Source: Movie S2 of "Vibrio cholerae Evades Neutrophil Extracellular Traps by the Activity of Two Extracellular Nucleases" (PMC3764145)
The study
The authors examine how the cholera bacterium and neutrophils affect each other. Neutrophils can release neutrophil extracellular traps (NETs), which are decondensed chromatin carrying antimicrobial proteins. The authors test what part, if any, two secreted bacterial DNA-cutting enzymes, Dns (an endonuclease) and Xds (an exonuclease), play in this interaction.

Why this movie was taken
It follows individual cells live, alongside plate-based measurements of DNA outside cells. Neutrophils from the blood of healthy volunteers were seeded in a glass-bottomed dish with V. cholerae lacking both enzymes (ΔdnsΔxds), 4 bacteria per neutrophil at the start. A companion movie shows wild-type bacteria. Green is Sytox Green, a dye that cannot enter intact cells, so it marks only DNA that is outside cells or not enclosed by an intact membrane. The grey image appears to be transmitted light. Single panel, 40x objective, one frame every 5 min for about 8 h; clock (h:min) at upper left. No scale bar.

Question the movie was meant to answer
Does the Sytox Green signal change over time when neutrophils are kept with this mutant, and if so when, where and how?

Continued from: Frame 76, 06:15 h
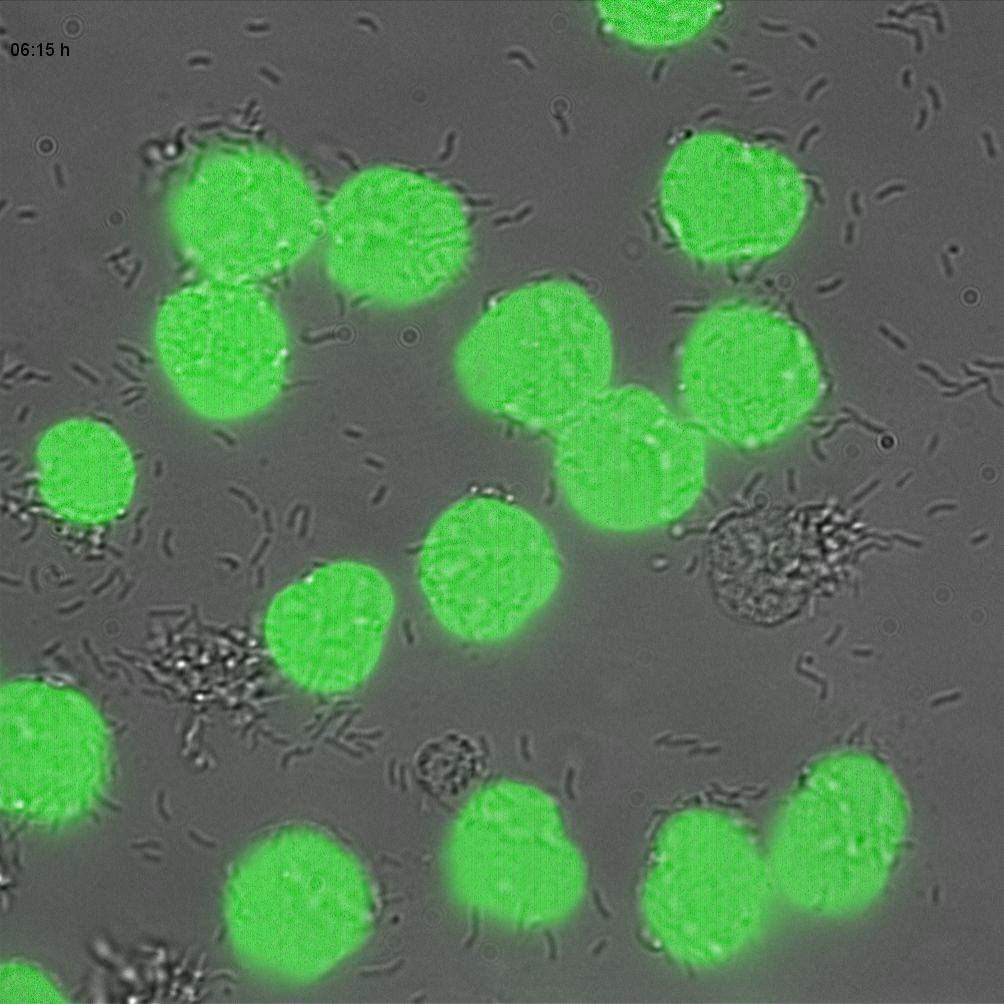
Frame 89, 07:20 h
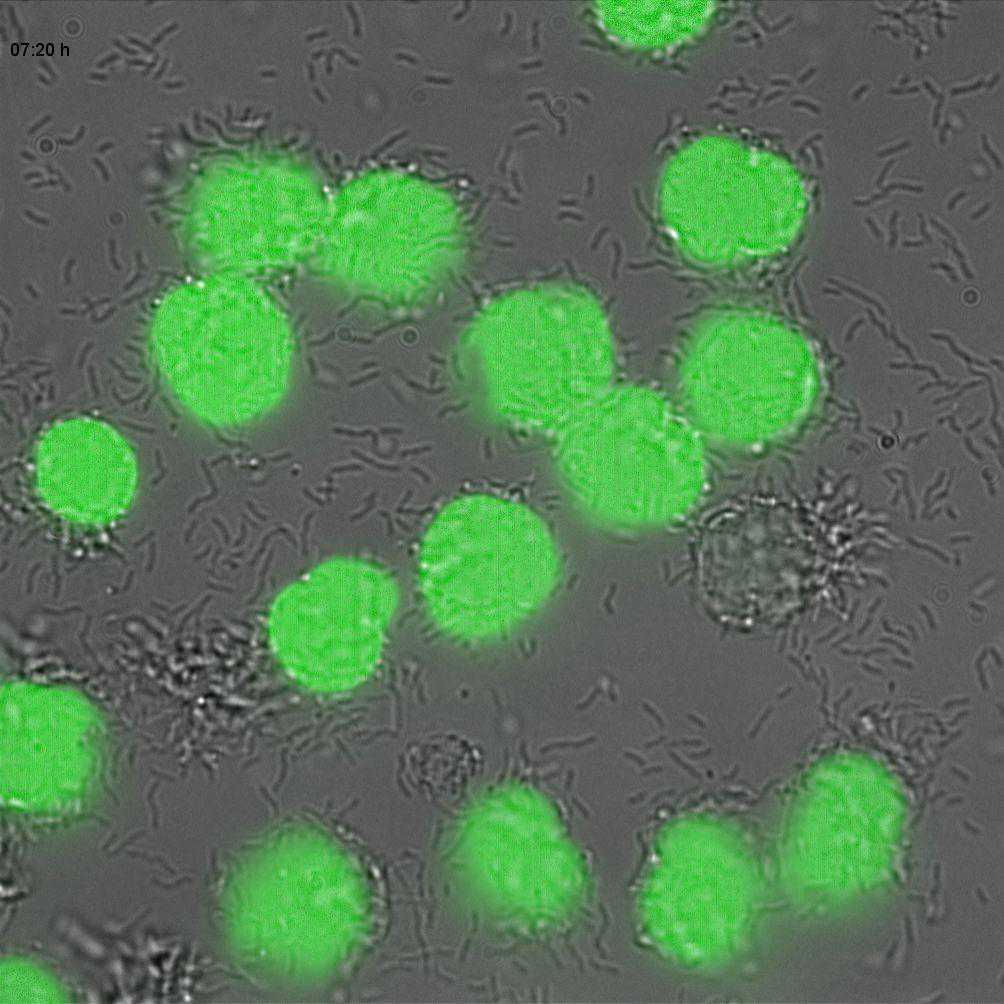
The last intact neutrophil is now beginning to fail. It excluded visible Sytox until about 07:00, then showed a faint interior signal that has risen slowly since 07:05, while its granules gave way to coarser, rounded contents. This fits an early membrane leak, with the dye reaching chromatin that shows no separate lobes and has probably already loosened. Rods ring its edge and form a dense, outward-pointing tuft on one side, but toxins, the bacterial load or simple ageing could each have weakened it.

*V. cholerae* is still multiplying: visible rods rose roughly another two- to threefold, gaps between dead cells have filled, and long curved chains suggest daughters staying attached after division.

Several DNA bodies, chiefly the lower cells and the upper-left pair, have lost their sharp edges and shrunk gradually since about 06:30. Their chromatin may be loosening outward or being cut away from the edge, but lifting out of focus would look similar. The first dead cell's DNA stays compact. Exposed DNA thus persists for hours, still without a clear NET cloud.

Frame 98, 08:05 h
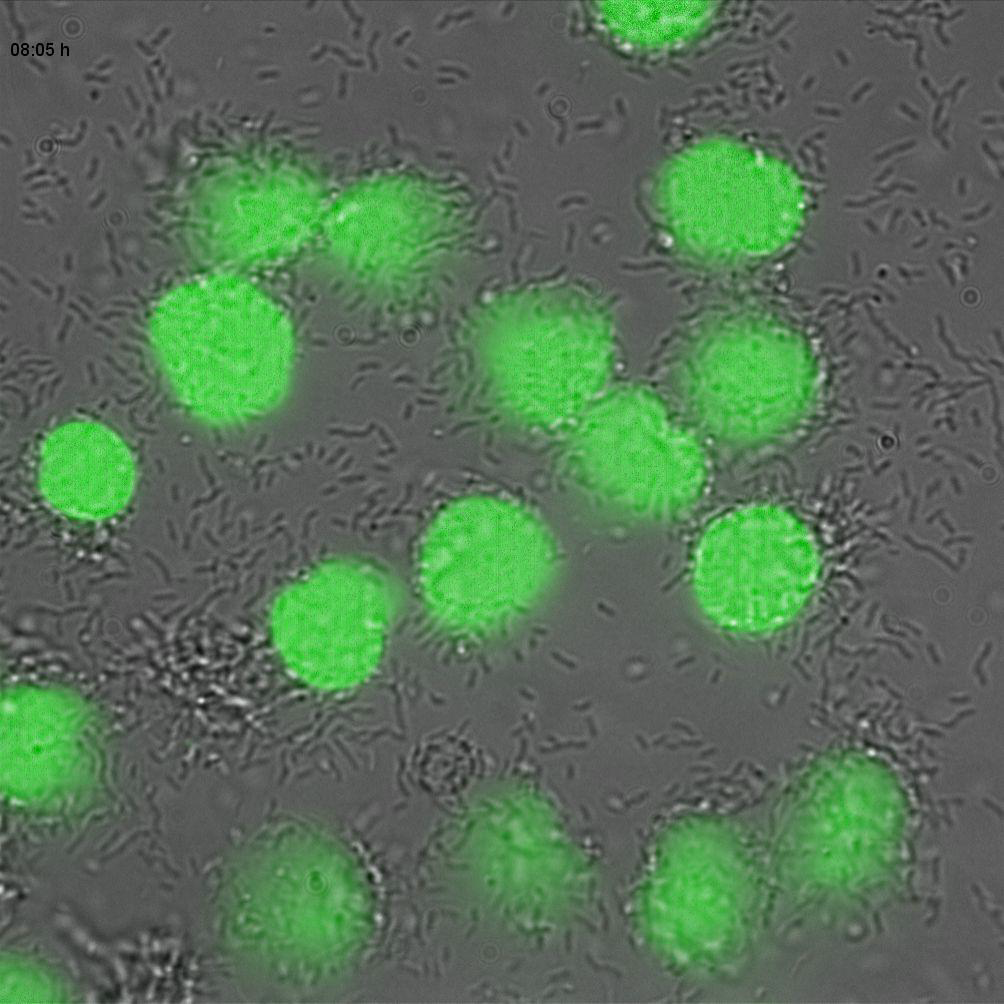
The last intact neutrophil has ruptured, so every nucleated cell in view now has exposed DNA. After its slow leak, the failure was quick: by 07:30 Sytox was bright mainly on the side away from the bacterial tuft, and by 07:35 it filled the cell, which has stayed round and sharp-edged since. Its chromatin had probably already spread through the cytoplasm, as in the previous cell to rupture, which was also unevenly filled at first. The brighter side probably shows where chromatin was most accessible; dye spreads through a cell too fast to reveal where the membrane broke at this frame rate.

Several older DNA bodies, chiefly the lower cells and the upper-left pair, are now dimming and blurring faster, with rods fringing or overlying them. A sharp step at 07:50–07:55 coincides with a focus change, but the loss remains once the bacteria are sharp again at 08:05. Their chromatin may be thinning outward, lifting out of focus or being degraded, perhaps by neutrophil DNases or other nucleases. Uniform bleaching is unlikely, because the first dead cell, exposed longest, stays bright and compact. Exposed DNA therefore lasts for hours without Dns and Xds, but its signal now declines in some cells. No fibrous NET is visible, and *V. cholerae* remains abundant.

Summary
Neutrophils began adherent and crawling, with no exposed DNA (00:00). They then contracted and rounded, and one lost its membrane barrier at about 00:45, just after blebbing. Its lobed nucleus stained brightly by 00:50, while its neighbours kept reshaping. Death spread cell by cell: most neutrophils were permeable by 02:15 and nearly all by 04:05. As nuclear lobes merged, or after chromatin had apparently already spread, DNA came to fill rounded, swollen cells. This resembles the decondensation that precedes NET release in other work (PMC6138659), but toxin-driven lysis could contribute, and no fibrous NET was seen.

*V. cholerae* survived outside the cells and visible rods rose more than threefold between 05:10 and 06:15, after most neutrophils had failed. The second-to-last neutrophil ruptured at about 05:05. The last leaked from about 07:05 and filled with Sytox by 07:35. DNA bodies persisted for hours, then several blurred and shrank from about 06:30, while the first dead cell's DNA stayed compact.

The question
Yes, the Sytox signal changes. It is absent at 00:00, appears in one nucleus at 00:45, spreads between about 01:30 and 04:05, and reaches the last nucleated cell by 07:35. It starts in nuclear lobes or as a dim interior stain, then fills whole cells. It stays mostly cell-sized, with edges softening from about 06:30 and some cells dimming by 08:05. Frames 00:00, 01:10, 04:05 and 08:05 show this clearly.

The companion wild-type movie differs mainly at the end. There too the signal appears in nuclear lobes and swells into cell-filling bodies, but from its peak near 06:15 the DNA bodies blur and vanish one after another, and the Sytox-positive area falls by about 90% by 08:05. Here it falls by only about 10% in total and 30% in brightly stained area. That fits Dns and Xds removing exposed DNA late in the encounter, though each movie is one field of cells.

The movie answers the question of timing and place clearly, but only partly shows what the signal means: Sytox cannot separate NET release from lytic death.

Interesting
First, dye flooded some neutrophils while nuclear lobes were distinct, and others only after the lobes had dissolved and the nucleus had swelled. One of the late-flooding cells had already leaked a little dye while lobed, so a single process with the membrane failing at different stages may explain both better than two death routes. I am moderately sure of the two timings, less of the cause. Imaging a permeant DNA dye with a membrane marker, using toxin mutants and PAD4 or elastase inhibitors, would test this.

Second, DNA bodies faded unequally even without Dns and Xds, and fading cells were fringed by rods. The softening looks like the start of the wild-type loss, but is much slower. Other nucleases, outward loosening or bacteria lifting the DNA out of focus could explain it; I am unsure which. Z-stacks, DNase inhibition and a bacteria-free lysed control would separate these.

Third, a lobe pinched off one neutrophil by about 01:40 and stayed Sytox-negative to 08:05. It is probably a nucleus-free fragment, though Sytox cannot show whether its membrane is intact. Hoechst and calcein would test both, and labelled bacteria would show whether it still engulfs them.

